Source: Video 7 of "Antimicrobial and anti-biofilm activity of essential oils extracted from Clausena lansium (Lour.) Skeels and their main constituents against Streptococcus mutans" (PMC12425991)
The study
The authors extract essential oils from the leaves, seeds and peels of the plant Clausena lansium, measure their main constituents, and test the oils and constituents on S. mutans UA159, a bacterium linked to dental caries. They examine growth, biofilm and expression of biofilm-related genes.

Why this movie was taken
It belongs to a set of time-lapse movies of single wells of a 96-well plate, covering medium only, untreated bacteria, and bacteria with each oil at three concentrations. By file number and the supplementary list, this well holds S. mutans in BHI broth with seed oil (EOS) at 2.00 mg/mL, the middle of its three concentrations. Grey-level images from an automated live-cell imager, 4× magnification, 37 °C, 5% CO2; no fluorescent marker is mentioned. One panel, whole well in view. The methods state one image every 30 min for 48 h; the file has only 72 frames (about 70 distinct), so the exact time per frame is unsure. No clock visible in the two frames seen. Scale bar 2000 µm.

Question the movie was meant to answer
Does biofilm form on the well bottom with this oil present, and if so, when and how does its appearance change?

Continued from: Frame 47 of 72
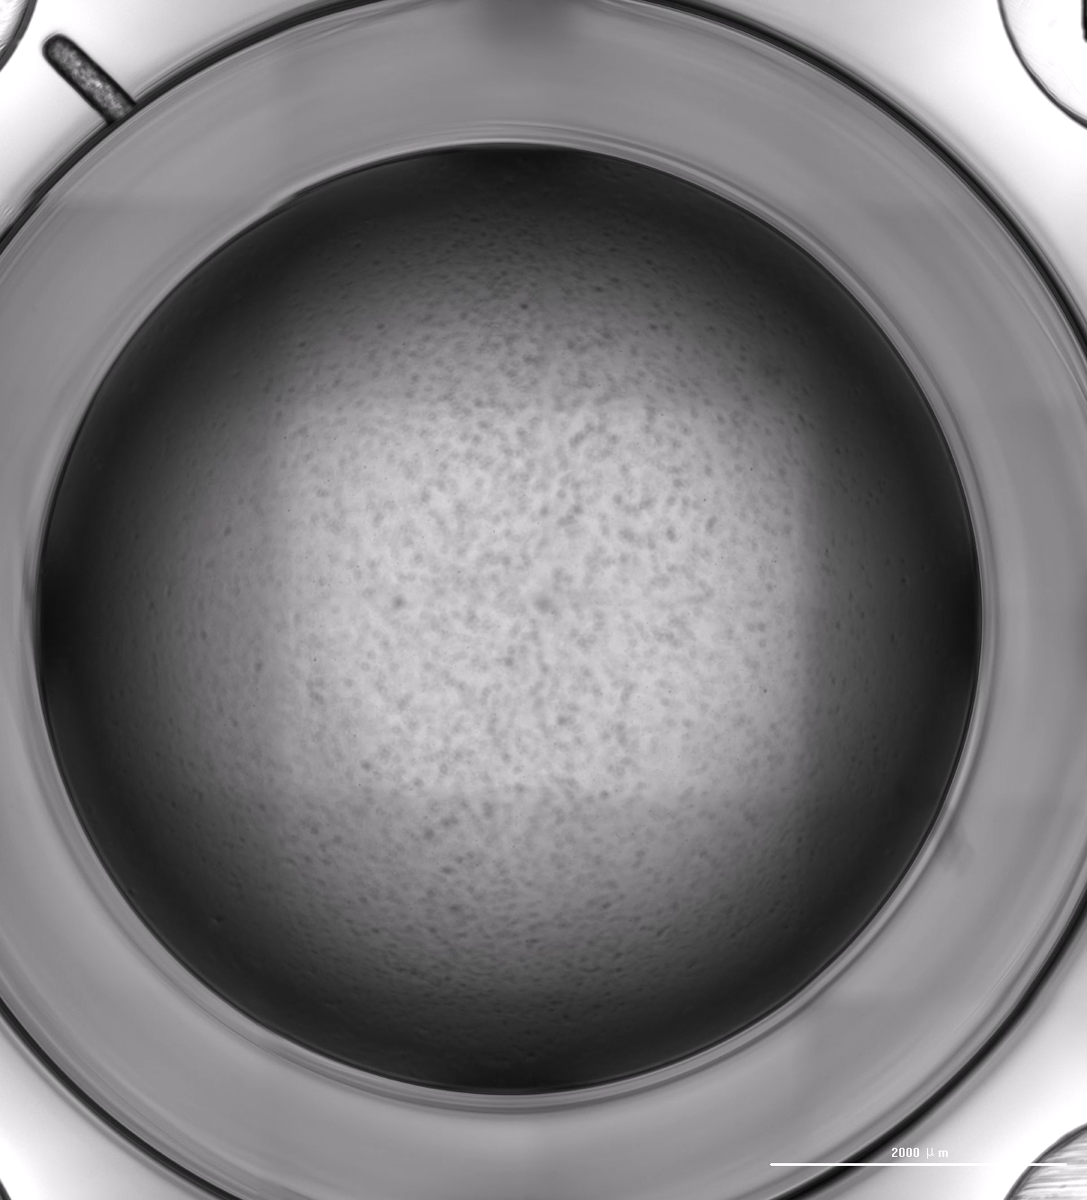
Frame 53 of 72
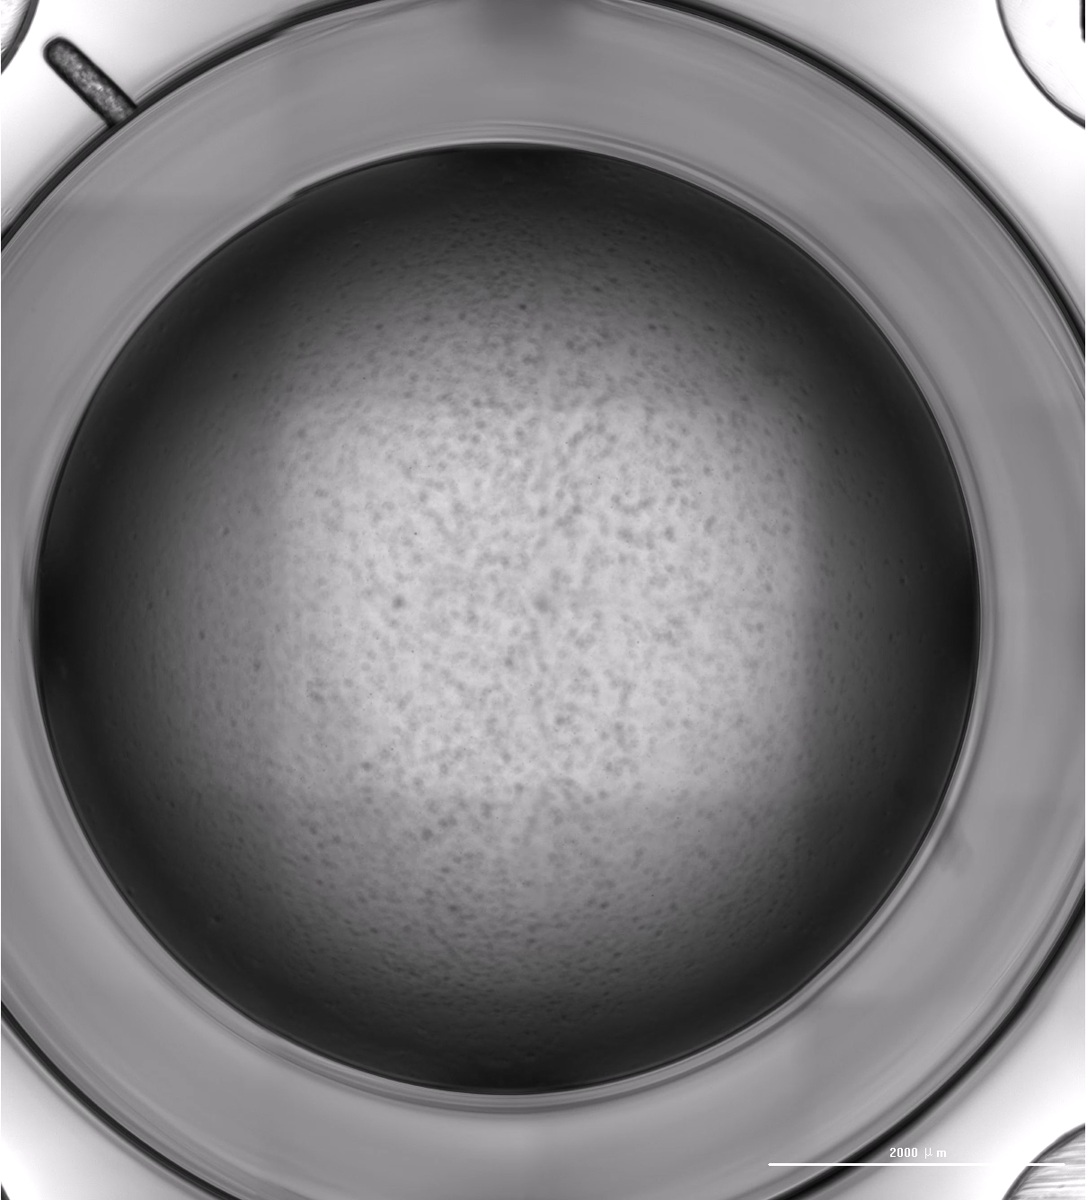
One small fixed spot up and to the left, near the shaded margin, darkens in place over this interval, the first hint that something in the Streptococcus mutans well may be growing, although no biofilm can be recognized. It was barely distinguishable at the start and is a distinct, compact dot by the end, while its surroundings stay the same. A clump beginning to divide would look like this; a particle or droplet sticking there would too, and one spot of a few tens of micrometres is not enough to choose.

Elsewhere the well remains almost static. The soft spot left of the centre, the faint central patch and the clusters above them keep their places without widening. Pale gaps between the spots look a little clearer around and below the centre, which is the opposite of a spreading bacterial layer, but the difference is close to what a small focus change gives.

The very few sharp specks come and go between frames, so some particles still move freely. The central broth stays about as transparent, so bulk growth remains restrained by the oil, though dead and arrested cells would look alike.

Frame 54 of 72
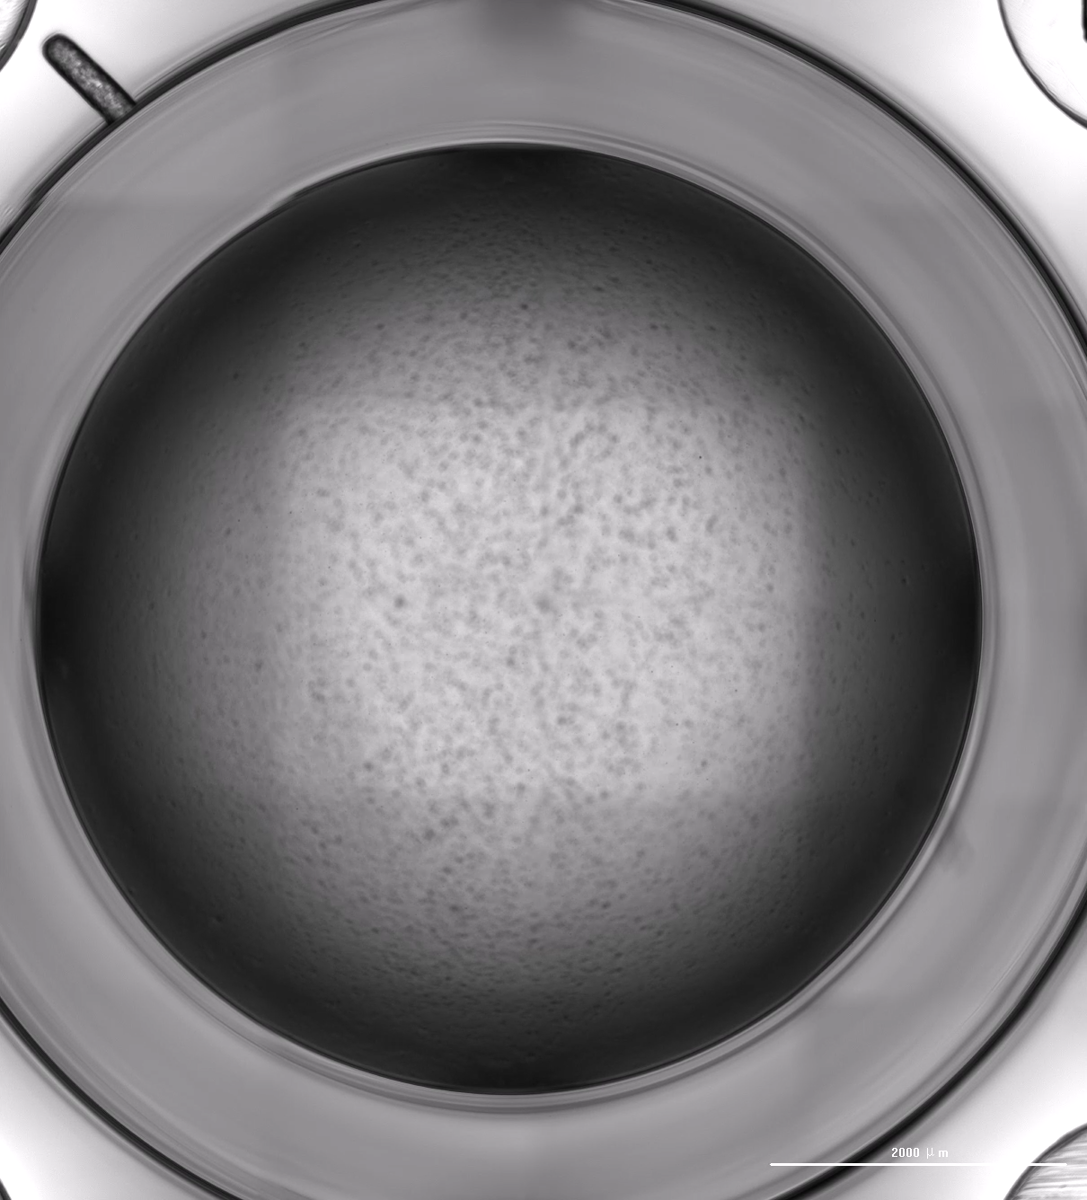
Streptococcus mutans did not visibly change the well over this single step, and no biofilm can be recognized. The compact dot up and to the left, near the shaded margin, holds the place where it had been darkening and is about as strong as before, so it is a lasting object rather than a passing speck, but one step cannot show whether it is growing. The soft spot left of the centre, the faint central patch and the clusters above them keep their places and size, apart from a small shift of the whole view. The pale gaps neither widen further nor fill in, so they support neither merging droplets nor a spreading bacterial layer.

A few tiny sharp specks again lie in new places, for example right of the centre, so some particles are still loose and uncaptured by any matrix. The central broth remains about as transparent, with no general regrowth. Growth still appears restrained by the oil in the bulk; sparse living cells or a thin, low-contrast layer would still escape detection.

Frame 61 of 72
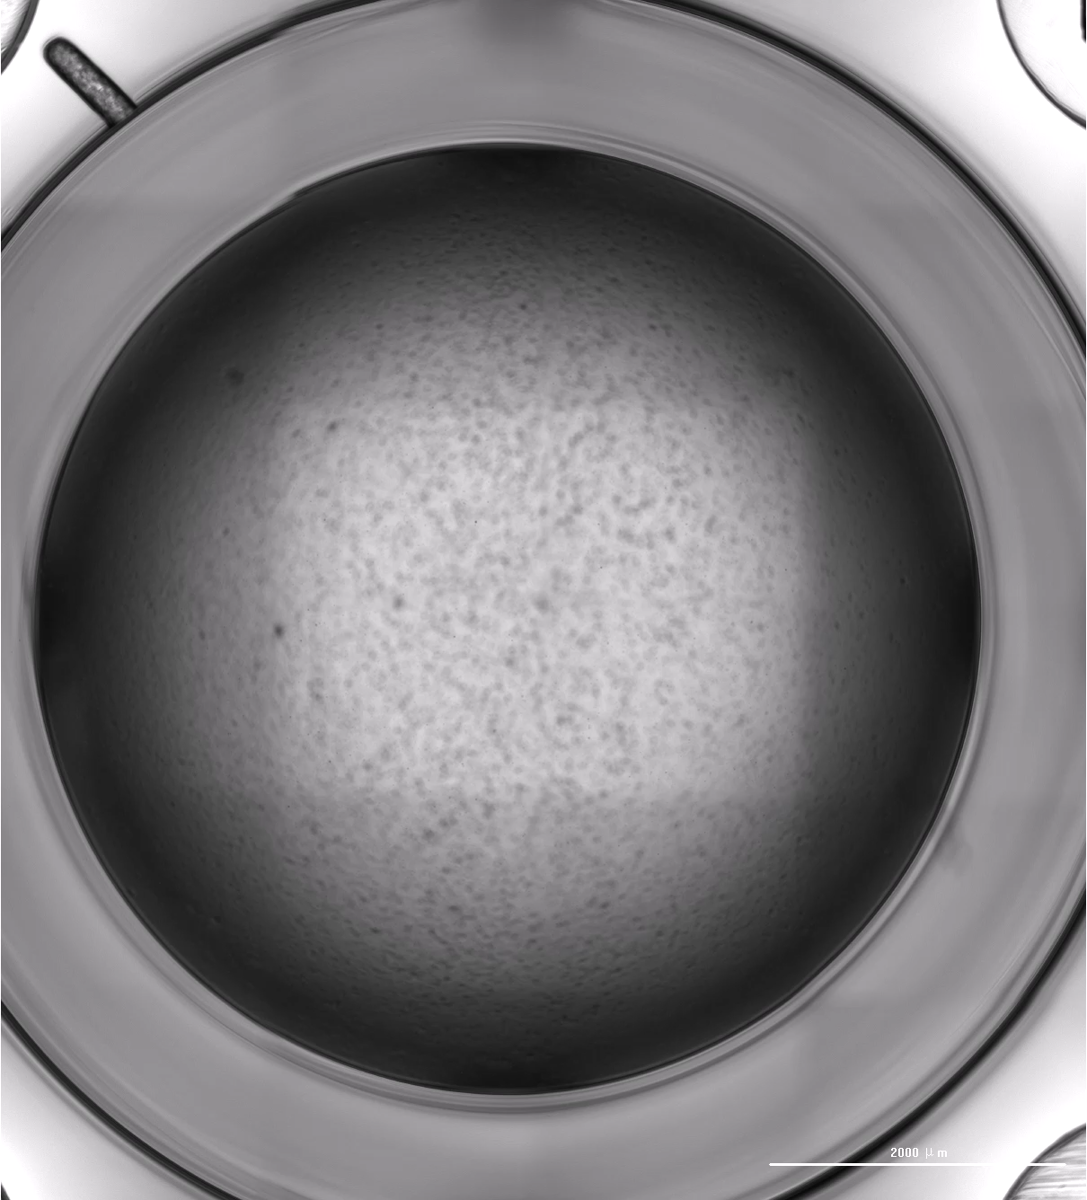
A few isolated fixed spots are now gaining material in place, which is probably regrowth of *Streptococcus mutans* from rare survivors, although no continuous biofilm has formed. The compact dot up and to the left, near the shaded margin, darkens further and broadens to roughly 100 µm. A second spot left of the centre, between the older dark spot and the rim, is faint partway through and then darkens over successive frames to about 80 µm. A third between them strengthens more modestly, and a faint one appears toward the right margin. The older spot and most of the mottling stay about the same, so a general focus change does not explain this.

Steady growth at a few fixed points fits microcolonies, perhaps as volatile oil constituents decline. The well with half this oil dose supports that reading: similar foci appeared there earlier, expanded, merged and were followed by general darkening. Droplets enlarging by coalescence would look similar at this stage. The central broth remains about as transparent, so the bulk culture still appears restrained.

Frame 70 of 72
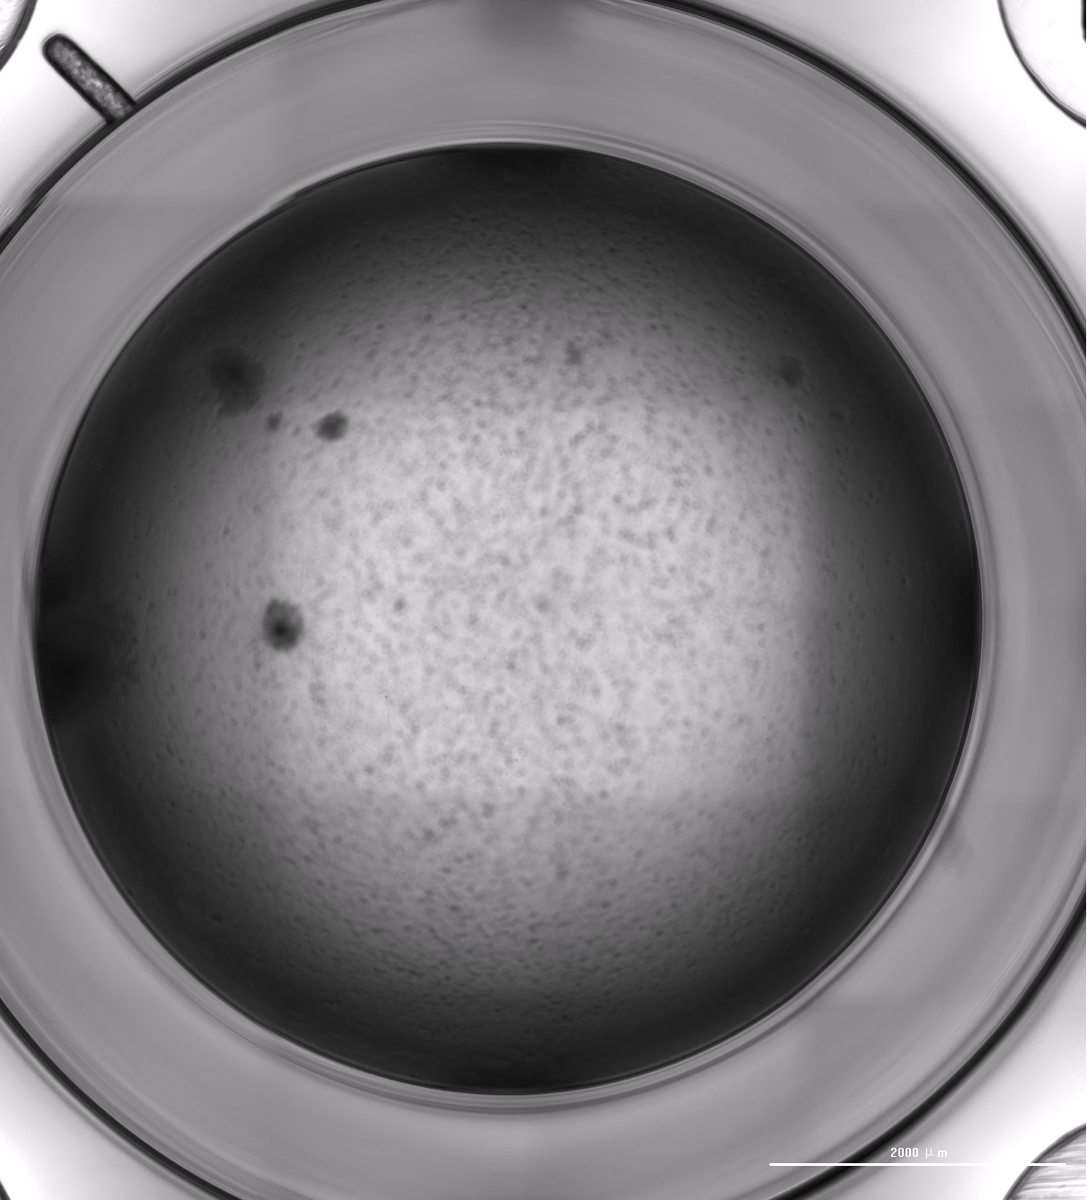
A few fixed foci are expanding outward like colonies, so *Streptococcus mutans* survivors are probably regrowing in this well, although no continuous biofilm has formed. The focus left of centre widens from about 80 to roughly 320 µm around a dense core; two toward the upper left also enlarge, one to about 400 µm, and a broad patch emerges at the left rim. Smaller foci strengthen elsewhere. The main focus adds close to a fifth to its diameter in each step, so its area doubles about every two frames, and expansion looks most obvious late; the older spot nearby and most of the mottling stay unchanged.

Proportional growth around stationary cores, with irregular, lobed outlines, makes coalescing oil or condensation unlikely. It fits cohesive microcolonies whose daughters are held together by adhesins and matrix, perhaps as volatile oil is lost. Foci in the half-dose well grew at nearly the same rate and ended in a dark, dense culture, while the medium-only and 4.00 mg/mL wells stayed clear, so a contaminant of broth or oil is less likely; no cells are resolved to prove it. The central broth stays transparent, so growth remains confined to these foci. They are not flattened along the rim like the mottling, which suggests that they lie at a different level, possibly on the floor.

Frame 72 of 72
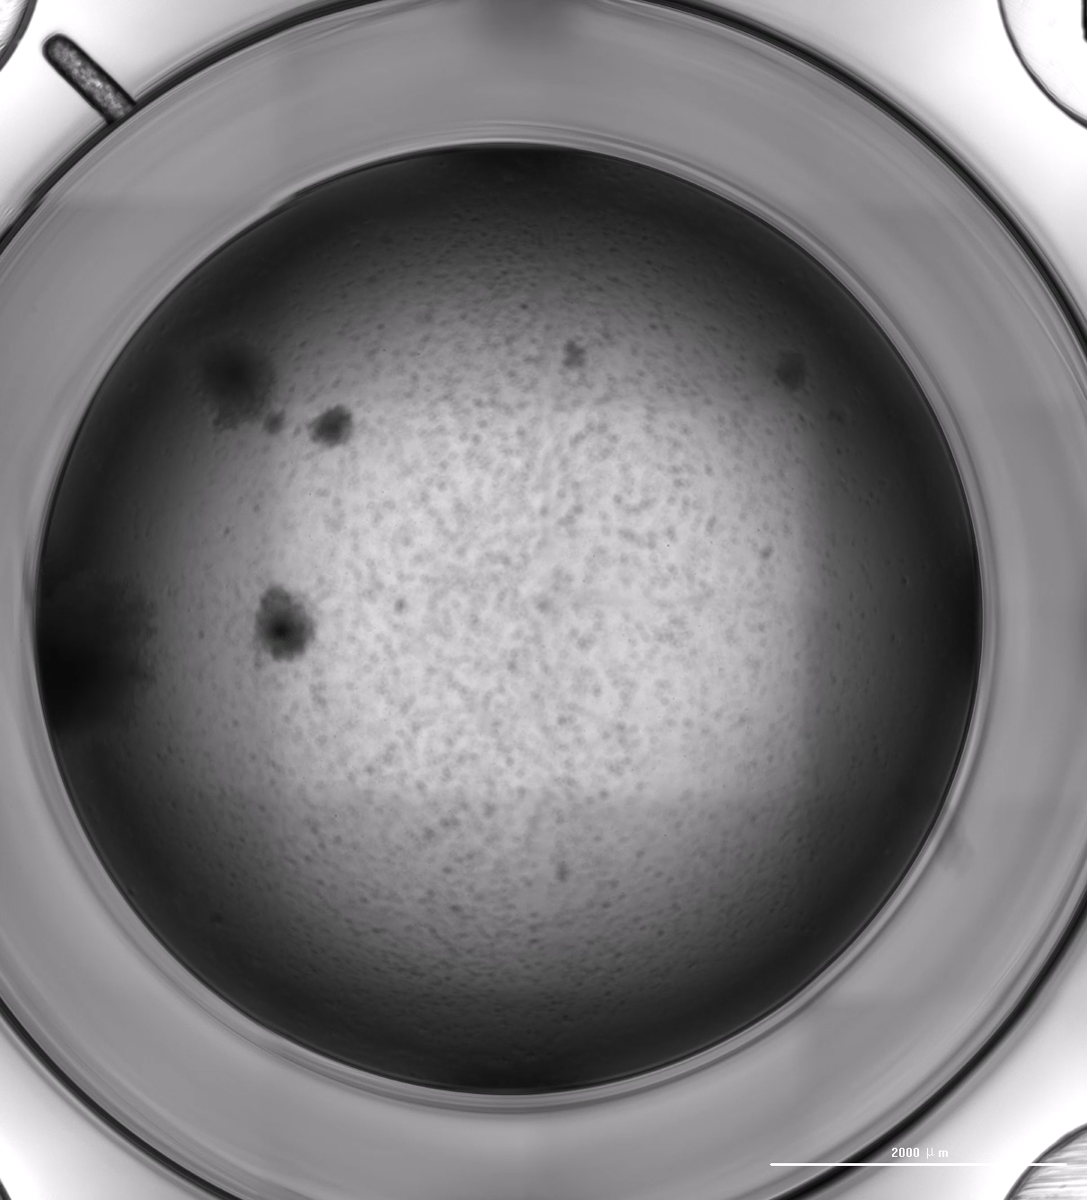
Several fixed foci are still expanding at the end, yet no continuous *Streptococcus mutans* biofilm has formed. The focus left of centre enlarges in both steps, from roughly 320 to 450 µm across, with a dense core and increasingly lobed fringe. The left-rim and upper-left patches also advance, the latter almost reaching a small neighbour; foci above centre and at right strengthen. The older spot and mottling barely change.

If frames are 30–40 minutes apart, the isolated focus gains about 45–65 µm in radius per hour and its area doubles in about 1–1.4 hours. That pace is within reach of dividing cocci: turbidity in the untreated well doubled in little more than one frame, and published doubling times for this strain in BHI are 1.6–1.8 hours (PMC6141683, PMC8264796). Expansion that accelerates in proportion to size also fits division throughout a young cluster. I would therefore favour *S. mutans* survivors over a filamentous contaminant, although neither cells nor hyphae are resolved.

The central broth stays transparent, fitting bulk growth still restrained by the oil, whereas the untreated well is opaque. Identifying the foci for certain requires higher magnification or plating.

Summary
*Streptococcus mutans* normally builds biofilm by settling, attaching through adhesins, dividing in place and secreting matrix. In this seed-oil well, at the dose the authors list as the minimum inhibitory concentration, that sequence never produced a recognizable continuous layer. Times assume 30–40 minutes per frame.

Through frame 11 (about 5–7 h), most sharp specks moved freely, so they were probably loose oil droplets or clumps; from frame 4 a few soft spots stayed fixed. By frame 20 (about 10–13 h) soft mottling had accumulated, and from about frame 29 (14–19 h) it stayed nearly static while the loose specks dwindled. The central broth remained transparent throughout, whereas the untreated well was nearly opaque by about frame 10. Bulk growth was therefore restrained in the presence of the oil, perhaps through membrane damage by its hydrophobic constituents.

A first compact focus darkened in place by about frame 53 (26–35 h), and others followed by frame 61 (30–40 h). The isolated focus added close to a fifth to its diameter in each frame, reaching roughly 450 µm by frame 72 (36–47 h). The half-dose well developed the same kind of foci earlier, and they merged and were followed by general darkening, so these are most likely regrowing *S. mutans*. Most of the mottling did not join in.

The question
The movie answers this partly. No recognizable continuous biofilm formed on the well bottom: frames 1 and 8 show separate particles, and frames 35 and 53 a static mottling that neither widens nor merges. Appearance changed late, when one focus was distinct by frame 53, several by frame 61, and all were expanding clearly by frame 70; they were lobed with dense cores at frame 72, still separated by unchanged areas.

Against the untreated well, the oil well shows long suppression followed by local escape rather than sterilization; the 4.00 mg/mL well stayed clear to the end. Whether the foci are attached *S. mutans* biofilm is not proven, because no cells are visible and their depth is unknown. A thin, low-contrast layer could also be missed, and each condition was compared in a single well.

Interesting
First, the foci regrow from a few points at a steady proportional rate. The isolated one doubles its area in about 1–1.4 h, slower than turbidity doubled in the untreated well and close to the rate of foci at half the dose. This suggests rare survivors dividing almost freely once the oil no longer holds them back; in other work too, under sucrose-rich conditions, only a subset of *S. mutans* settlers grows into microcolonies that later merge (PMC7070081). I am confident of the expansion and moderately confident of the identity. Higher magnification, Gram staining, plating and 16S/ITS sequencing would decide, and retesting isolates would separate tolerance from chance survival.

Second, the foci measured inside the well expand at similar proportional rates, so their different sizes mainly reflect different starting times. The upper-left focus starts first; the broad patch at the left rim is detected only later, though shading there could have hidden it. Staggered escape could reflect uneven local oil loss or chance; confidence is low. Replicate wells and sealing against evaporation would test this, and oil vapours are known to influence microplate assays (PMC7766725).

Third, the mottling accumulates, locks in place and persists beside growing foci. It is flattened along the rim as if on, or seen through, the curved liquid surface, whereas the foci are not, so the two probably lie at different levels. The medium-only and 4.00 mg/mL wells lack mottling and the 1.00 mg/mL well has it, so neither ordinary condensation nor oil dose alone explains it; pinned oil mixed with arrested bacterial clumps is possible. Confidence that it is not actively growing is moderate. Focal stacks, oil-only wells and live/dead staining would distinguish these.

